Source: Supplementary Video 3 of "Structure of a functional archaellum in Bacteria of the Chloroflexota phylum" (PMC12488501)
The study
The authors searched genomes of the bacterial phylum Chloroflexota for genes of the archaellum, the rotary, ATP-driven motility filament of Archaea. They then cultivated one species that carries a complete gene cluster, the thermophilic, multicellular filamentous bacterium Litorilinea aerophila (strain DSM25763), earlier described as nonmotile, and examined its surface and behaviour.

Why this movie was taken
It is one of seven time-lapse videos of live, unmodified cells. Cells were taken from a semi-solid agar motility plate, incubated in filtered marine broth for 90 min at 55 °C with shaking, diluted in prewarmed broth and put in a glass-bottomed dish. Imaging was phase contrast on an inverted microscope, 100x oil objective, preheated to 55 °C. There is one panel, with no fluorescent marker; surface filaments are not labelled. The methods give 0.051 s between frames and export at 30 frames per second; whether every recorded frame is kept here is not stated. No clock is printed. Scale bar 10 µm.

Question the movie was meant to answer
Do the cells move in liquid, and if so, how do the cell body and its ends behave?

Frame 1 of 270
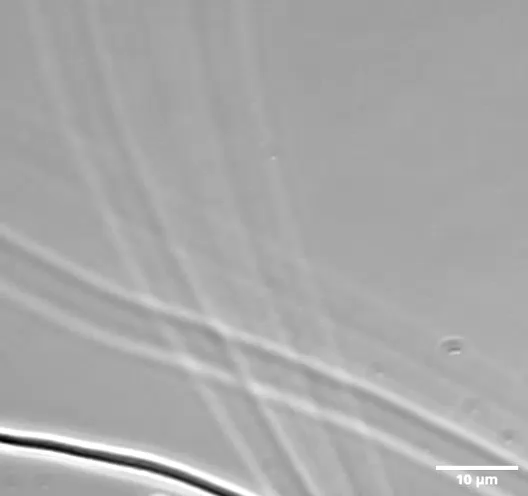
Litorilinea aerophila lives as a multicellular filament, a chain of cells joined end to end, so movement of the whole organism would require force from its individual cells to be passed along a long, flexible body. Its genome carries a full archaellum gene cluster. In Archaea, an ATPase at the base of this machine drives rotation of a thin helical filament, which pushes the cell through liquid. Archaella are about 10 nm wide and unlabelled here, so any activity has to be inferred from how the cell bodies move. The experiment asks whether live filaments at 55 °C, near their growth conditions, move themselves, and what their ends do.

At the start, several filaments lie at different depths in the broth. One sits in focus as a smooth, gently curved dark body, while others cross above or below it as faint paired lines, their contrast lost to defocus. Those crossing the field extend beyond it, so they are probably tens of micrometres long, and no free end can be clearly identified. Septa between cells are not resolved. The gentle bends show that the chains can curve, but a single frame cannot reveal whether they are swimming, gliding, drifting or still. Coming frames must separate self-propulsion from flow, with the small free particles as a useful reference.

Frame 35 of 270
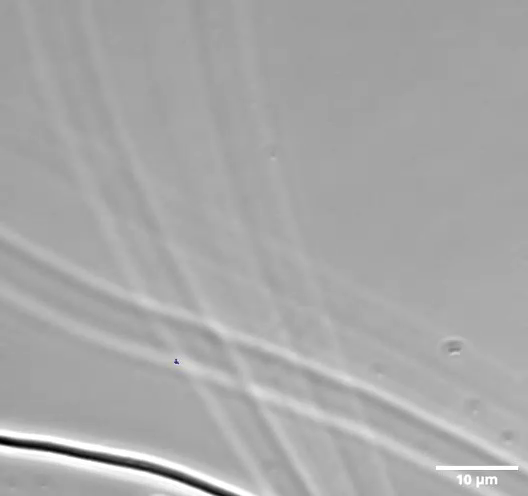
The filaments show no clear self-propulsion over this interval, about 1.7 s if every recorded frame was kept. The steep out-of-focus filament shifts sideways by less than a micrometre, most visibly toward its upper part, while the in-focus filament and the broad one crossing it keep nearly the same curves. A long, flexible chain could bend this much through thermal motion, weak flow or force from its cells, so the shift does not point to archaellum activity.

The nearby particles hardly move, which argues against strong flow at their depth, although they may be stuck to the glass and so be poor flow tracers. Sliding along the long axis could still go unnoticed, because the bodies are smooth and no ends are in view. The tiny coloured spot that appears and thickens beside the filament crossing is probably an added tracking trace rather than a cell structure; its compactness suggests that the tracked point has barely travelled.

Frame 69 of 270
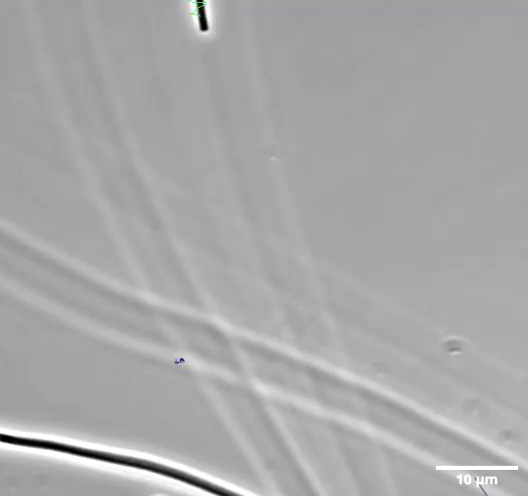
A filament now moves into view end-first along its own long axis, the first sign of directed movement. Its blunt leading end advances almost 4 µm past the field edge in roughly 10 frames, or about 7 µm/s if every recorded frame was kept. The other filaments only shift slightly and the particles stay put, so bulk flow is an unlikely cause, though flow at this filament's own depth is not excluded.

A rotary motor such as the archaellum could provide this thrust, but its filaments cannot be seen, and it is unclear whether force acts at the leading end, the trailing end or along the chain. Gliding is an alternative, as the filamentous relative Chloroflexus aggregans moves that way (PMC11434263). The tip shifts about 0.7 µm to one side and then about 1 µm back as it advances, so the end may be swinging or gyrating, as a rotating, slightly bent body would.

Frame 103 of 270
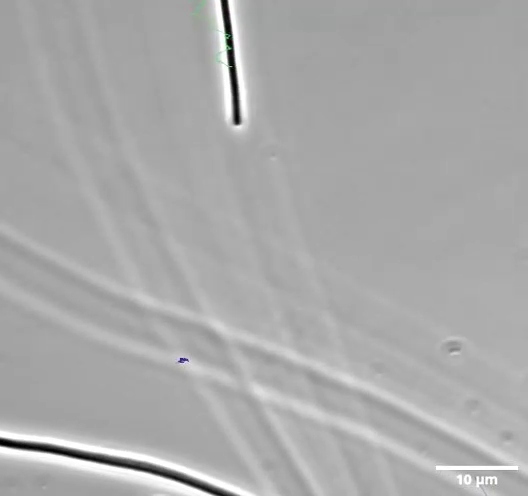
The filament keeps swimming end-first, and its leading end now also swings as it advances. The tip gains about 11.5 µm in 34 frames, roughly 7 µm/s if every recorded frame was kept, without reversing but unevenly: twice, with the tip tilted out to the same side, it barely advances for three or four frames. At this scale drag would stop a chain almost at once, so its cells must be supplying net thrust over each swing, unless a local current carries it; the neighbouring filaments and particles stay nearly in place.

The end tilts to one side and back several times, moving laterally by about 1–3 µm. It also blurs and sharpens, and it blurs in two opposite ways: once as a dark smear, at other times with a bright end-spot. It therefore passes to both sides of the focal plane. Together these fit gyration of a slightly bent body, as expected if it counter-rotates against rotary motors such as archaella, but they do not prove rotation. Gliding fits less well, because the end does not look held against a surface.

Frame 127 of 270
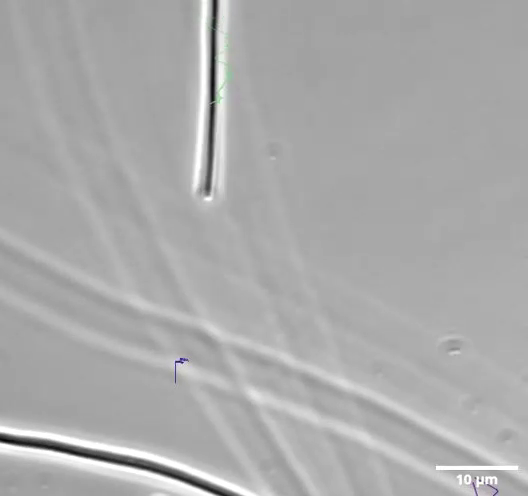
The filament keeps swimming end-first. Its cells sustain net thrust without reversing, carrying the tip about 8.5 µm in 24 frames, again roughly 7 µm/s if every frame was kept, though in steps with near-stalls of a few frames between them. About 24 µm of the chain is now in view and its rear is still hidden, so where the motors act remains unknown.

The front part now flexes as it swings. Its curve opens to one side and then the other, and the tip crosses about 2.3 µm within the last four frames, nearly all of it in the final one. Swings recur roughly every 8–12 frames, perhaps twice a second. A bent body turning about its long axis would look like this in projection, and archaellum-like motors would make the body counter-rotate, but side-to-side bending could look similar.

The tip loses much of its contrast while the lower filament loses less than a tenth, so the movement in depth belongs mostly to the swimmer and not to a focus change. The out-of-focus neighbours now start to drift sideways together, by about 1 µm. A gentle current may therefore flow at their depth, far slower than the swimmer moves.

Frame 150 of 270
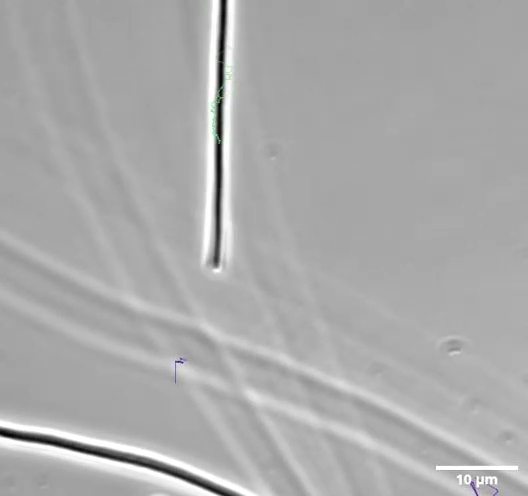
The leading end now repeats a regular cycle as the filament swims, and this strengthens the case for gyration. It reaches one side, crosses to the other and comes back every 11–12 frames, about 1.7 times a second if every recorded frame was kept. Its sideways range is about 1.2–2.2 µm, and the chain behind it bends as it swings.

The tip loses contrast at similar points in successive cycles, midway through the return sweep, and is sharper near both sides. A tip circling the long axis would be displaced in depth midway and return toward focus at each side; flat side-to-side bending explains this less well, although smear during a fast sweep could add blur.

The cells still deliver net thrust: the tip gains about 8.5 µm in 23 frames (about 7 µm/s), roughly 4–5 µm per cycle, without reversing, while the out-of-focus neighbours drift by less than 1 µm. Probably archaella turn one way and the body counter-rotates, but neither the motors nor their location, nor the rear end, is visible.

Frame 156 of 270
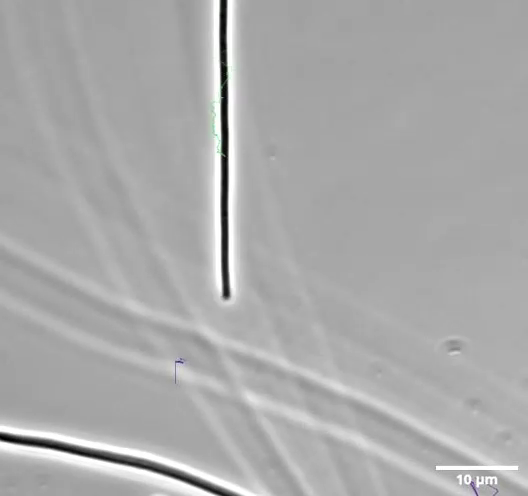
The filament keeps swimming, and its front passes through about half a swing cycle. The tip moves to one side, stays there for about four frames with the chain behind it bent, then crosses to the other side, moving about 1.9 µm in two frames as the body straightens. During the first move the tip is blurred; during the crossing back it is sharp and dark. A tip circling the long axis, with its orbit lying partly outside the focal plane, would show this difference. Flat bending explains it less well, although the filament's overall tilt could also be changing.

The tip gains about 3.5–4 µm in six frames, or 11–12 µm/s if every frame was kept, but unevenly: it slows to about 0.4 µm per frame while held to the side and gains about 0.7 µm per frame as it crosses. Foreshortening explains little of this, because a swing of this size would shorten the bent front by only about 0.2 µm. Thrust or drag probably varies within each turn, unless frame spacing does. The out-of-focus neighbours drift about 0.5 µm together, so a current may add a little. The earlier 7 µm/s remains the better estimate. About 36 µm of the chain now shows, with its rear still hidden.

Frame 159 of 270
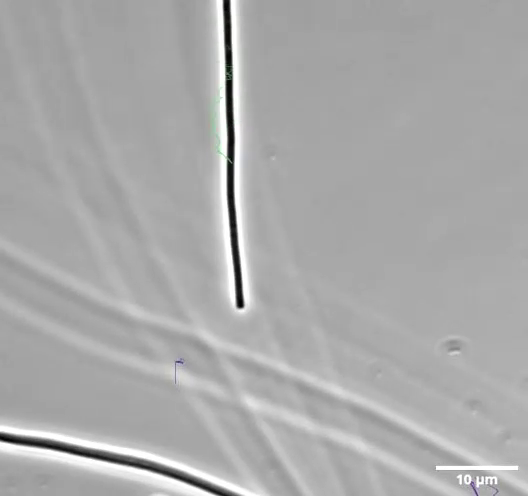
The filament keeps swimming while its front completes the crossing to the other side, carrying on the same swing cycle. The tip moves sideways by about 0.6 µm in each frame, 1.6 µm in total, while the chain where it enters the field shifts only about 0.5 µm the same way, so displacement grows toward the free end. The tip also darkens and sharpens as it reaches the side, matching its focus pattern in earlier cycles.

A shallow bend lies about 20 µm behind the tip and moves forward roughly with the body. This suggests a fixed bend being turned, as counter-rotation against archaella would do, rather than a bending wave travelling along the chain, though three frames are few to judge by.

The tip gains about 1.1 µm, again near 7 µm/s if every frame was kept, but nearly all in the last frame. It nearly stalls during the crossing itself, so its slow phases are not confined to when the tip is held to the side. The swing is too small to hide this much advance by foreshortening.

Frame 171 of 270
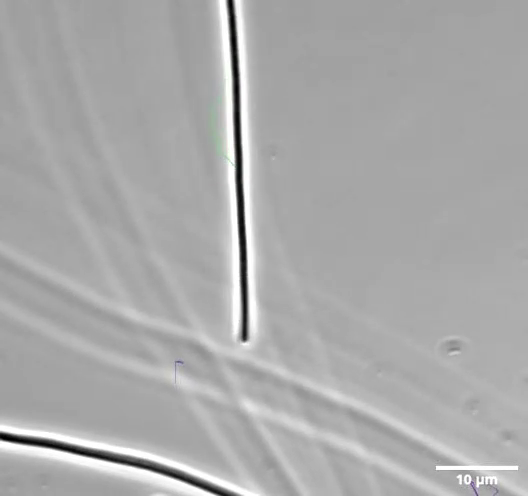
The filament's front completes one full swing while its cells keep up steady thrust, and this cycle strengthens the case that a fixed bend is being turned. The tip crosses to the far side within about four frames and returns over the next six, a range of about 2 µm and a period of about 10 frames, or two turns a second if every recorded frame was kept. The main bend flips from one side to the other but stays about 14 µm behind the tip, whereas a bending wave should travel along the chain.

The chain looks nearly straight twice per cycle. On the outward pass it is sharp and dark, but on the return its core thins and fades, so it probably lies at a different depth. Turning predicts that difference; flat bending does not, although tilt could contribute.

The tip gains about 4 µm, again near 7 µm/s. Archaella driving body counter-rotation would fit, but the motors and the rear end, more than 40 µm behind the tip, remain unseen.

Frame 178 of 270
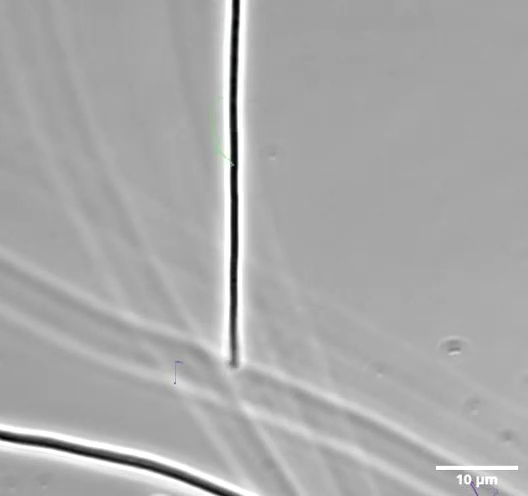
The swimming filament's front goes through another part of its swing cycle, and the bend now seems to turn out of the focal plane instead of unbending. Over six frames the tip moves about 1.8 µm sideways, with a bend about 11-13 µm behind it, much as before. In the last frame it starts back by about 0.5 µm and the chain looks nearly straight. The front several micrometres thin and fade at the same time, while the cells behind stay dark. A rigid bend rotating about the long axis would look straight just when its end tilts in depth; flat bending would not need this. The tip also crosses the blurred image of another filament, which lowers its contrast, but the fading extends well behind the crossing.

The cells sustain net thrust: the tip gains about 3.2 µm, or 9 µm/s if every frame was kept, in uneven steps. It is not visibly halted or deflected at the crossing, so the two filaments probably lie at different depths. Archaella remain a plausible but unseen drive.

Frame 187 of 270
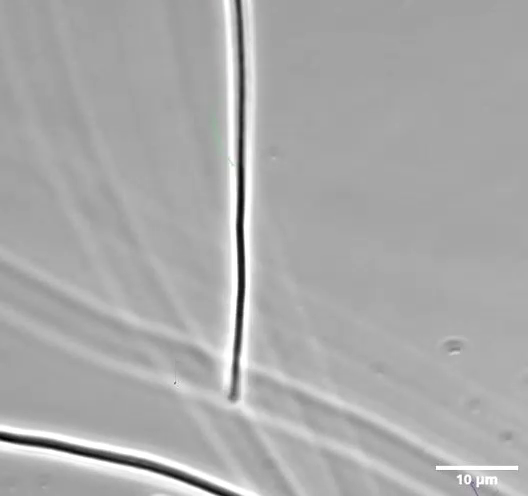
The filament's front goes through almost another full swing while its cells keep pushing it forward, repeating the last cycle closely. The tip moves about 2 µm to one side within three frames, then back about 2.5 µm to the other over the next four, and is just turning again. That makes 9–10 frames per cycle, again about two a second if every frame was kept. Shallow bends about 13 and 20 µm behind the tip appear with opposite curvature at the two extremes, at nearly unchanged distances. This favours fixed bends being turned over waves travelling along the chain.

The chain is dark as it straightens mid-cycle, whereas the tip is faded at both ends of the interval. This time it fades while the front is still bent, so fading does not strictly coincide with the straight look.

The tip gains about 4 µm, or 9 µm/s. Projection should largely cancel over nearly a full cycle, so the filament has probably sped up slightly from 7 µm/s. Unseen archaella remain the likely drive.

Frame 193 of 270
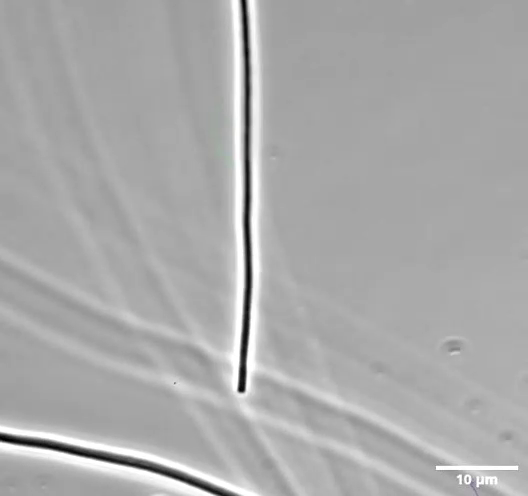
The filament has stopped swimming forward, and its gyration nearly stops with it. The tip, which had been gaining about 4 µm over a similar time, instead slips back about 1 µm, mostly in the first three frames, then holds nearly still. The expected return swing does not develop: the tip drifts sideways only about 1 µm in six frames, and the chain where it enters the field shifts almost as much, so the body translates rather than swings. The bends about 14 and 21 µm behind the tip keep the same curvature, although earlier they flipped within about half a cycle.

Losing thrust and turning together suggests that one drive powers both, as rotary archaella would. Their motors may be pausing or switching direction; many archaea reverse by switching archaellum rotation, but the small setback does not yet establish a reversal. An unseen obstacle or contact at the filament crossing could also stop it. The tip sharpens meanwhile, so part of the retreat may be a change in depth.

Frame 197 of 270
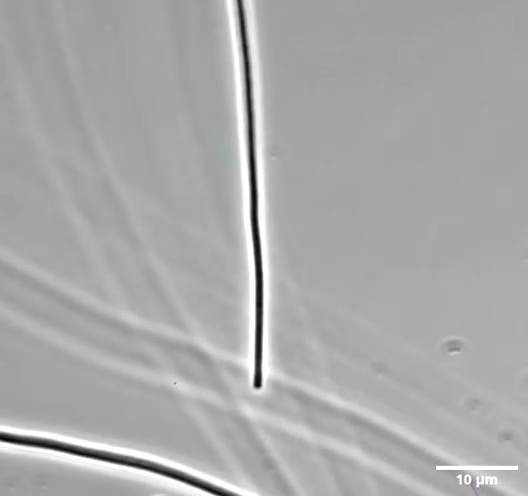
The filament is backing up slightly and pivoting almost as a rigid rod, instead of resuming its forward gyration. The tip slips back another 0.6 µm or so in four frames, roughly 3 µm/s if every frame was kept, and moves about 1.9 µm sideways, while the chain at the field edge shifts about 0.5 µm the opposite way. The body therefore turns by 2–3° about a point nearly 40 µm behind the tip. This replaces the sideways translation of the last note.

The bends keep their sense and the front stays sharp and dark, so the chain tilts within the focal plane and shows little of its earlier turning about the long axis. A turn this small shortens the projected length very little, so the retreat is probably real, though the bends do not clearly move back with the tip. Archaella switching rotation could be starting a reversal; elastic recoil, or a swing of the hidden rear, would also fit.

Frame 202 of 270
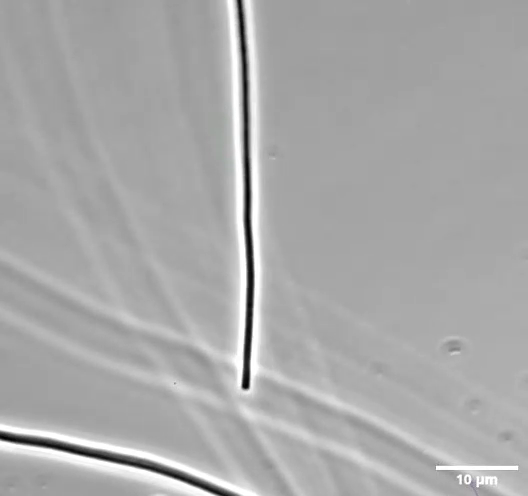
The filament has stopped backing up but keeps pivoting, so its cells are giving no net thrust along the chain while some sideways force still acts on it. The tip's axial position changes by only about 0.1 µm, within measurement error, yet it moves about 1.5 µm sideways in five frames. Displacement shrinks steadily backward to almost nothing at the field edge, a nearly rigid turn of about 2° around a point some 47 µm behind the tip.

The bends about 13 and 20 µm behind the tip keep their sense, and the front stays sharp and dark. Earlier, they flipped within half a cycle; they have now held for roughly a full cycle's duration, so turning about the long axis has largely ceased. Thermal rotation of so long a chain should be slower than this pivot, and the neighbours barely move. Because the chain near the field edge stays put while the front swings, either the hidden rear is held or the force acts nearer the front; elastic relaxation could also contribute. The halted retreat weakens the reversal idea: a pause in unseen archaella, or a held rear, now fits better.

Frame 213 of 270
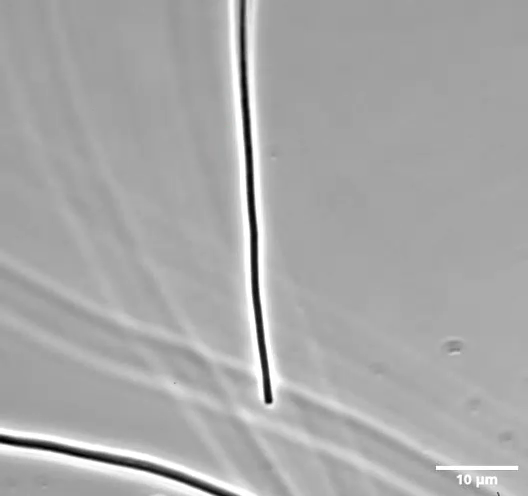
The filament starts swimming forward again, and turning about its long axis resumes with it. For about five frames the tip gains almost nothing and drifts less than 1 µm sideways. It then swings about 2 µm in four frames and advances about 1.7 µm in six, or 5–6 µm/s if every recorded frame was kept. The bends about 13 and 20 µm behind the tip flip their sense over the same four frames but stay at those distances, as fixed bends given a half-turn would.

Thrust and turning have now stopped and restarted together, which strengthens the case for one rotary drive, probably unseen archaella. The chain near the field edge shifts and loses contrast first, while the front is still dark and bent the old way. Torque may therefore be arriving from the hidden rear, though one restart cannot locate the motors. Because the filament resumes in its original direction, the stop was a pause with a small setback, not a lasting reversal; release from an obstacle remains possible.

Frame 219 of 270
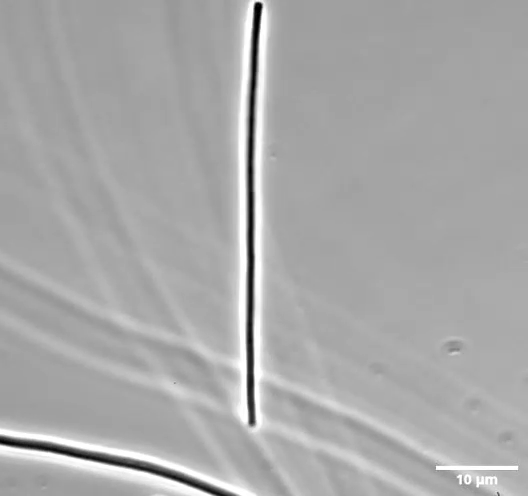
The filament swims forward at full pace again, and its rear end comes into view, turning along with the rest of the body. The tip gains about 2.6 µm in six frames, or 8–9 µm/s if every recorded frame was kept. It sweeps about 2.7 µm to one side and starts back, while the rear flips from curving one way to the other in about four frames. The bends about 13 and 20 µm behind the tip keep their places and look nearly straight as the chain's core thins, again as turning fixed bends would.

The whole chain is about 51 µm long, with a blunt rear and no visible appendage, so archaella remain inferred. Electron microscopy of this species finds archaella at the filament poles (PMC13319060), so motors at one or both ends are more likely than motors all along the chain; this movie cannot tell which end drives.

The pivot during the pause lay within about 4 µm of the rear end, which fits a rear that was held, or a force acting nearer the front.

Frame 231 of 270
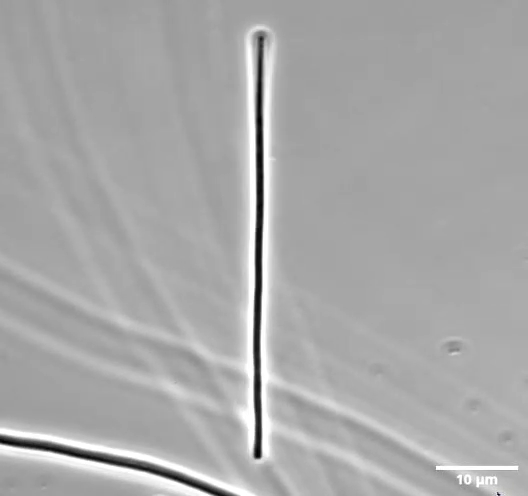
The whole filament now shows its body turning while its cells keep swimming it forward. It bows to one side, then the other, and back in about 8 frames, roughly 2.4 turns a second if every frame was kept; both ends swing about 1.7 µm, opposite to the middle. When the chain looks nearly straight, eight frames apart, the rear is faded both times; on the opposite pass it is sharp and dark. Turning predicts this alternation in depth better than flat bending.

On that pass the rear crosses over before the leading tip. The body is therefore probably slightly helical, so the rear-first change at the restart may reflect shape, not torque from the rear.

Both ends gain almost 4 µm, 6–7 µm/s, but slowly at first (about 4 µm/s), then a little over twice as fast, at nearly constant projected length. The slow and fast phases therefore belong to the whole body and not to foreshortening of its front; thrust or drag probably varies with the turn, unless frame spacing does. Archaella remain unseen.

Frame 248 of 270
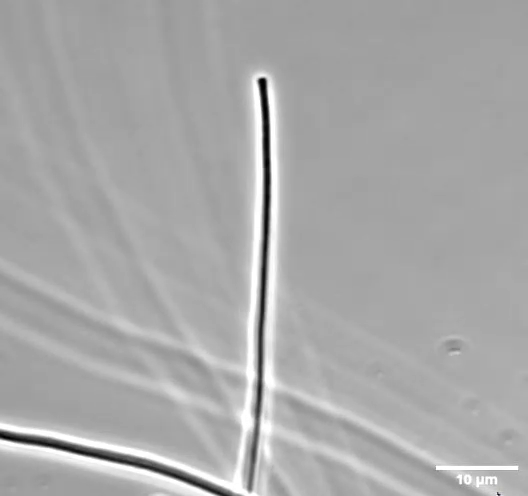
The filament completes one more turn while swimming, then its forward movement and turning stop together again as its front reaches the neighbouring filament across its path. The rear advances about 5.5 µm in 14 frames, near 8 µm/s if every frame was kept. Meanwhile the chain bows one way, then the other, and back in about 11 frames, its rear fading each time it passes through the same straight stage.

In the last three frames the rear gains almost nothing. The bow also keeps its sense, although an interval of the same length reversed it one turn earlier. The rear shifts sideways by about 0.8 µm while the chain near the crossing barely moves, so the front is probably held there. In the first pause, by contrast, the pivot lay near the rear.

A second joint stop strengthens the link between thrust and turning, as rotary archaella would predict. It also makes obstruction more plausible than a motor pause. Contact is unproven, though: the front fades as it arrives while the neighbour stays in focus, so the two may lie at slightly different depths, and the leading tip is then hidden.

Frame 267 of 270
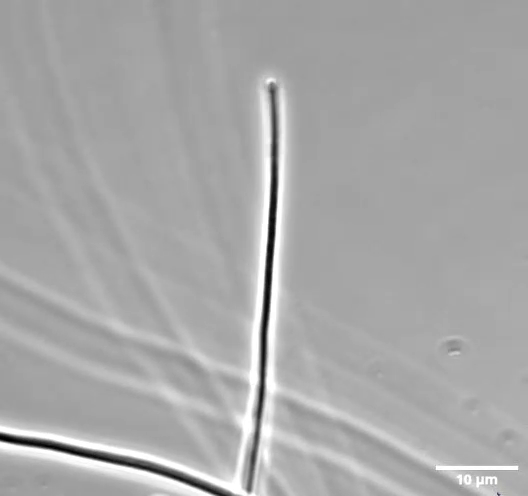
The filament stays stalled for almost the whole interval, about a second if every recorded frame was kept, and now pivots like a lever about its front. The rear end stays within about 0.6 µm along the swimming axis, dark and in focus, and the chain keeps the same bow. At its earlier rate it would have made one and a half to two turns and advanced 5–6 µm. It does not lie still, however: the rear sways about 1.2 µm from side to side, the chain 25 µm ahead about half as far, and the part near the crossing hardly at all. The front is therefore probably held, while flow, thermal motion or remaining thrust moves the free rear.

In the last three frames the rear moves about 1 µm sideways and roughly 0.5 µm forward, and its last several micrometres thin and fade. A bright spot forms at the end, whereas in the earlier turns it blurred to a dark disc. The rear thus leaves focus on the opposite side from before, so this looks more like a tilt in depth than the start of the usual turn.

The filament across its path shows no clear push, so what holds the front is unproven. Hook-like appendages occur at the filament poles of this species and may join cells (PMC13319060), which makes capture possible. This stop has lasted about as long as the first, roughly 20 frames, so a pause in unseen archaella also remains possible.

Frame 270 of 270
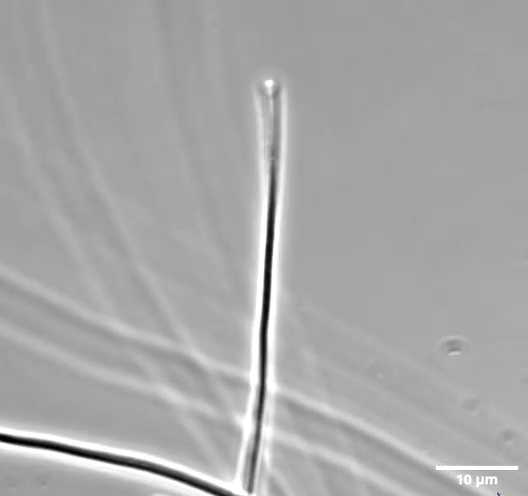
The filament's rear is tilting out of the focal plane, while its cells still give little or no forward thrust. Loss of contrast spreads forward from the rear tip until the dark core is nearly gone over about 8 µm. The tip itself shifts by only about 0.3 µm sideways and no more than 0.5 µm along the axis, part of which could be foreshortening. The neighbouring filaments keep their contrast and the chain near the crossing stays put, so the rear itself changes depth. The bright spot at the tip is probably defocus rather than an appendage.

In each earlier turn the rear blurred to a dark disc, without this bright spot, so it now lies on the opposite side of the focal plane and has gone further out of focus. This fits a chain hinged at its held front better than another turn about the long axis. The bow does not reverse before the movie ends, and a restart is not established. The movie does show that this supposedly nonmotile species swims in liquid, with a turning body and bouts in which thrust and rotation stop together. Archaella are the likely drive, though neither they nor the cause of the pauses is visible here.

